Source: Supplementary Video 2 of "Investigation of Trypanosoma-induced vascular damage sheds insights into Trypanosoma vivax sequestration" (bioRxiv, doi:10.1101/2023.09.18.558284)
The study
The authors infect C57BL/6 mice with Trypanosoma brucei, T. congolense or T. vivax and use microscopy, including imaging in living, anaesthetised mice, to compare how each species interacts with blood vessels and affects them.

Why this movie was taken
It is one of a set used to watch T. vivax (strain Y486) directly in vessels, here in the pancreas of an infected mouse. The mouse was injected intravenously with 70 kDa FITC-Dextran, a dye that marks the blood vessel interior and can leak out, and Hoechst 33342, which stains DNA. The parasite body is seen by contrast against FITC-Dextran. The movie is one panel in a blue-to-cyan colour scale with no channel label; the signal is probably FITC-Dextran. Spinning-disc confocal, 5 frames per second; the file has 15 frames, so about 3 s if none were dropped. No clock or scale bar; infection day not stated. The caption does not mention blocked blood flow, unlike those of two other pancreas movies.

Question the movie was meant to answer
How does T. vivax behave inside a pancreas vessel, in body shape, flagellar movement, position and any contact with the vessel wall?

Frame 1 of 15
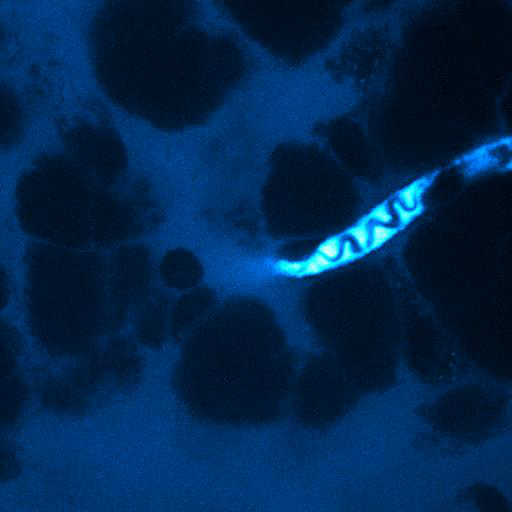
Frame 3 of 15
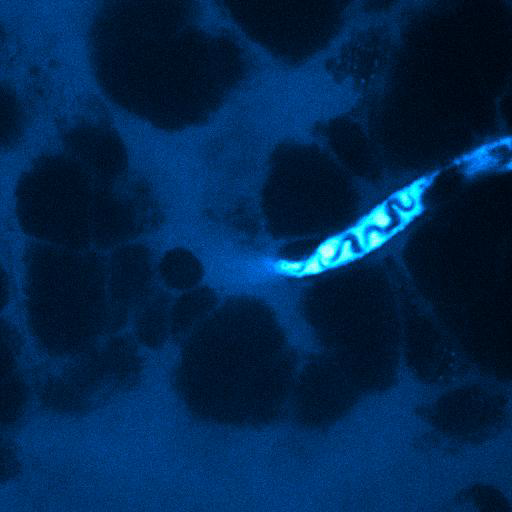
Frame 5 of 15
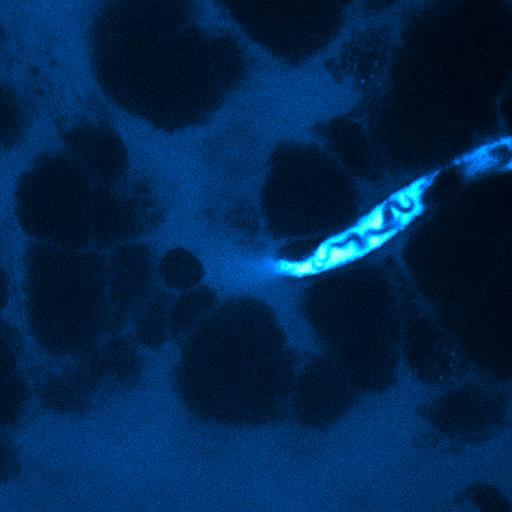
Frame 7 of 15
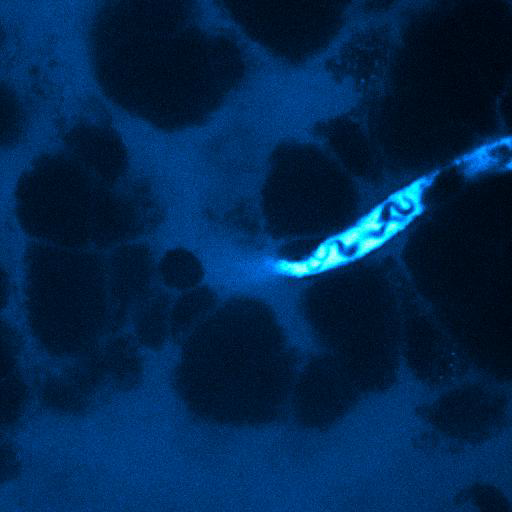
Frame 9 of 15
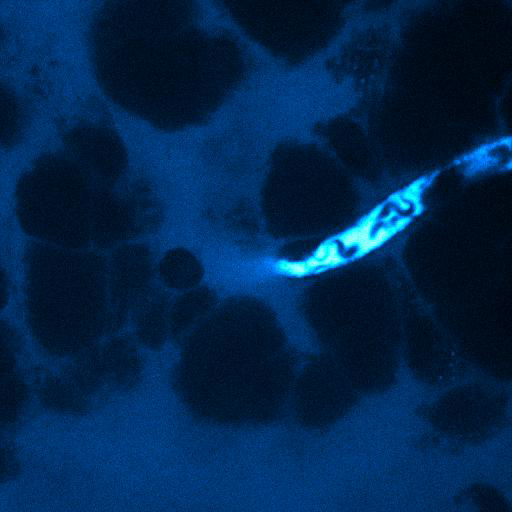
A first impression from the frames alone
One bend keeps its position at the neck while the rest of the segment reshapes, and thickens over time. Frames show: the rounded hook stays in the same corner of the lumen in every frame. It is a thin outline at the start and a thicker, darker profile by frames 13–15, while the strands connected to it or near it change repeatedly. Inference: a body end may be wedged, attached to endothelium, or slowly fed into the pocket by the beat. A persistent position in a moving cell is what a holding point would look like, but geometric trapping and tilting into focus are not excluded.

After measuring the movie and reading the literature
A parasite's bend lingers beside a vessel's neck
In one 3-second movie of Trypanosoma vivax in a mouse pancreas vessel, one of five bends tracked keeps its shape from frame 3 onward and drifts only a few pixels while its dye shadow widens and darkens, but whether it is held, sliding or turning into focus cannot be told from a single optical section.

The tests that would decide this finding cannot be run: there is one optical section, no wall label, no change of flow, and three seconds. What follows concerns one hook in one movie.

Trypanosoma vivax is a thin, flexible swimmer, seen as a dark shadow in dye-filled plasma. The first reader saw a rounded bend beside the vessel's pinched neck that stayed put and thickened, and wondered whether it was a holding point.

The bend is real and the stage and neck are still. Of five bends tracked, only this one keeps its shape: its frame-8 template matches at 0.91-0.97 in all sampled frames from 3 to 15, while the other four fall below 0.6. It is not motionless. Its vertex shifts about 5 px, roughly 2 um, and then stays within 1.5 px in frames 7-15. The neighbouring bend is also slow in frames 4-9.

The thickening is real too. Width rises from 4.0 to 6.75 px and minimum intensity falls from 313 to 111. Its size depends on the reference, 3.1-fold or 1.4-fold.

The cause is not settled. In frames 7-9 the vertex darkens while the stretch before it stays light, so no thick segment is seen passing. Dark area is not conserved over the whole movie, jumping from 65 to 106 px at frame 13. These favour a strand turning into focus, with a second strand overlapping. Against that, in frames 7-12 the hook gains about as much dark area as the upstream body loses, and the light stretch then darkens, as sliding would give. I lean to focus and overlap, 45% against 35% for gliding.

Is it held? Bright plasma lies between hook and right wall in all 15 frames, on four of four rows. Towards the lower wall the layer dims late without vanishing, and a strand lies there. Contact there, or out of plane, is untested.

None of four other movies shows it, but two are too coarse to count as absence. In Video 5 a thin end keeps to one corner and later swings free. T. vivax beats near 27-29 Hz in another strain, so 5 fps may mislead.

The authors show a still of this vessel as Fig. 6A and say parasites appear attached by the flagellum, but do not discuss this bend. Held points in moving trypanosomes are known in T. congolense and T. carassii. Only the description of this one bend is new, and interest is low.

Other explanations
1. Body gliding through a near-stationary bend (about 35%). FOR: near-conserved dark area in frames 7-12; the I<250 front advances from 21 px (frame 4) to 37 px (frame 15) along the fixed arc; the gap fills in frames 10-13. AGAINST: two dark lobes with a light gap until frame 9; total dark area jumps 65 to 106 px in frames 12-13; uniform darkening also moves a threshold front.
2. Adhesion or wedging at the hook (about 12%; could coexist with 1). FOR: only 1 of 5 bends keeps its shape; the lower plasma layer dims late; the paper reports flagellar adhesion. AGAINST: plasma on the right side in 15 of 15 frames; about 5 px shift; neighbouring bend slow in frames 4-9; Fig. 6A arrowheads do not point at the hook.
3. Sampling alias (about 8%): published T. vivax beats are 27-29 Hz in another strain against 5 fps. The hook's crisp outline argues against large motion within an exposure, but exposure time is unknown to me.
4. Drift, bleaching, repeated frames: rejected.

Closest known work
Nearest: PMC9307270 (opened, passages read): T. congolense in mouse vessels; body and flagellum move while attached at one wall spot, often by the distal flagellum; attachment points can shift. Same idea of a held point, but another species, followed far longer, with attachment scored.
PMC6759355 (opened): T. carassii in zebrafish anchors by the posterior end and crawls on vein walls; none attached in capillaries.
PMC4752354 (opened): T. vivax waveforms, 27-29 Hz beats, halts at obstacles; outside vessels.
PMC3499580 (opened): T. brucei body following pillars in confined swimming; nearest to the gliding rival.
PMC11865532 (opened): T. congolense flagellum touching endothelium in engineered vessels.
PMC12607885, PMC9826329: seen in search only, not opened.
Left as new: only the frame-by-frame description of one T. vivax bend.

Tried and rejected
Drift, repeated frames and brightness loss. Sliding as the only cause of the frame 7-9 darkening, although dark area is nearly conserved in frames 7-12, so sliding is not rejected overall. The threefold deficit rise as a calibrated figure (1.4-fold with another reference). Hand-ended traces as a measure of tip length. Correlation with frame 1 as a test of persistence, replaced by template tracking. My first statement of the right-hand plasma peak used one row; it is now four rows.

